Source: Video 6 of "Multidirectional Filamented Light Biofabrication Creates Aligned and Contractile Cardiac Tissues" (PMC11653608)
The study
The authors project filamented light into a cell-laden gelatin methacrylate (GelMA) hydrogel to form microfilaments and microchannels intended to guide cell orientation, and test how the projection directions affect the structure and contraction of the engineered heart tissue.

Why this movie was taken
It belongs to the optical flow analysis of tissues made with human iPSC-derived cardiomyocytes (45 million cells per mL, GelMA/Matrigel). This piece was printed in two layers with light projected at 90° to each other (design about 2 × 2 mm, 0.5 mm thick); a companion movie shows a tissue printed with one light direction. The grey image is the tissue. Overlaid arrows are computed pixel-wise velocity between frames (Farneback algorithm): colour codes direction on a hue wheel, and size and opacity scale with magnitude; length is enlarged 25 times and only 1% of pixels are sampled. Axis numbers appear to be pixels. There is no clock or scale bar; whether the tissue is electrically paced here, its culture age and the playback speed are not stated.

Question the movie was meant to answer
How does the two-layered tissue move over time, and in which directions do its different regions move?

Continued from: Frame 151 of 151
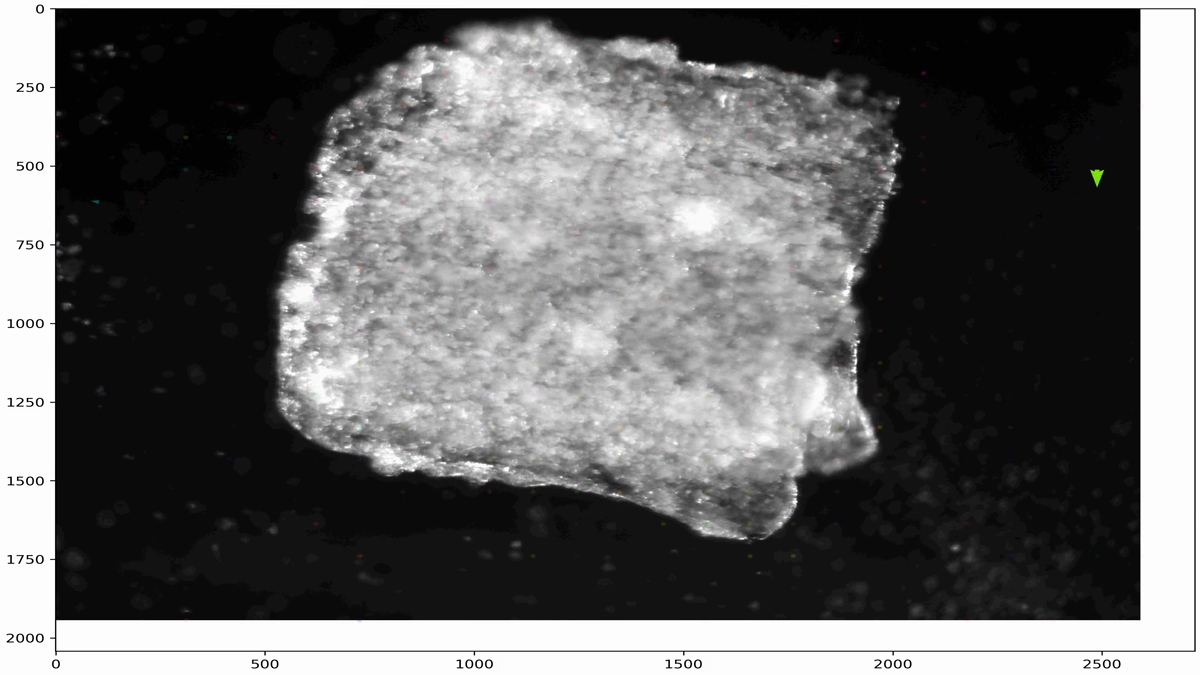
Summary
The slab is a soft gel packed with human iPSC-derived cardiomyocytes that act as one coupled tissue. Calcium presumably triggers cross-bridge pull, and strained gel and cells restore length; neither is measured. Two beats start about 75 frames apart, at about frames 9 and 84. In each, the tissue swings counterclockwise by up to about 1° (10, 85; weaker the second time), pulls down and left (12, 87–89), turns about 2° clockwise and stops, with the right side last (15–18, 90–92). At the peak it is about 6% shorter across its surface grain, 1–3% narrower along it, and covers about 9% less area. Relaxation begins as a slow upward creep of the whole slab (21–30, 96–104), followed by a faster up-and-right, then upward, release (31–38, 105–112). At frames 32 and 107 the slab is still about 3% shorter across the grain. Long diastoles follow (39–82, 113–151), with only a faint, fading upward settling.

The slab regains its shape but not its place (rest frames 1, 77 and 151). The whole piece, left margin included, travels upward by about 3% of its length per beat, so no side is firmly anchored.

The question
The movie answers partly. It clearly shows motion over time: two similar beats, each with swing, pull, hold and two-phase recoil, separated by rest. It also shows regional directions. At frames 32 and 107 the centre and upper left move mainly upward, while the lower lobe and right margin move up and right, and faster. At 87 the upper left angles rightward while the lower lobe goes leftward.

It does not show that crossed layers cause these differences. The motion mixes shortening with rotation, tilt and bulk travel; individual layers and cell orientation are unresolved. The one-direction tissue of Supplemental Video 5 narrows by about 6%, barely changes length and returns to its place. Shortening in both axes and net travel are thus peculiar to this piece of the two, but the pieces also differ in shape. Without a clock, absolute speeds remain unknown.

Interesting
1. The slab advances by a similar step with each beat, and debris just below it rises by the same step, mostly during recoil. Debris farther away drifts at its own pace, even in diastole while the slab is almost still, so camera motion is unlikely. Unequal contraction and recoil could pump the medium and carry the slab with it, or a background flow could move a loose piece. The step recurs through ten evenly spaced beats in Supplemental Video 4, which shows the same piece. I am confident of the displacement, unsure of the mechanism. Track slab and beads at different pacing rates, on low- and high-friction surfaces, and after blebbistatin.

2. Relaxation is slow, then fast, at matching delays in both beats. Isolated cardiac myofibrils also relax this way (PMC7932984), but one layer or region may release later, or the slab may bend and rebound. I am confident of the timing, unsure of the cause. Combine calcium imaging and force recording with single-layer controls.

3. A dark strip along the lower margin widens during contraction (18, 95), is still wide at frames 32 and 107, and is much narrower at rest, suggesting that the slab tilts or curls. Crossed layers pulling unequally could bend it. I am moderately sure of out-of-plane motion, unsure of its origin. Side-view or light-sheet imaging, with sarcomere staining of each layer, would test this.

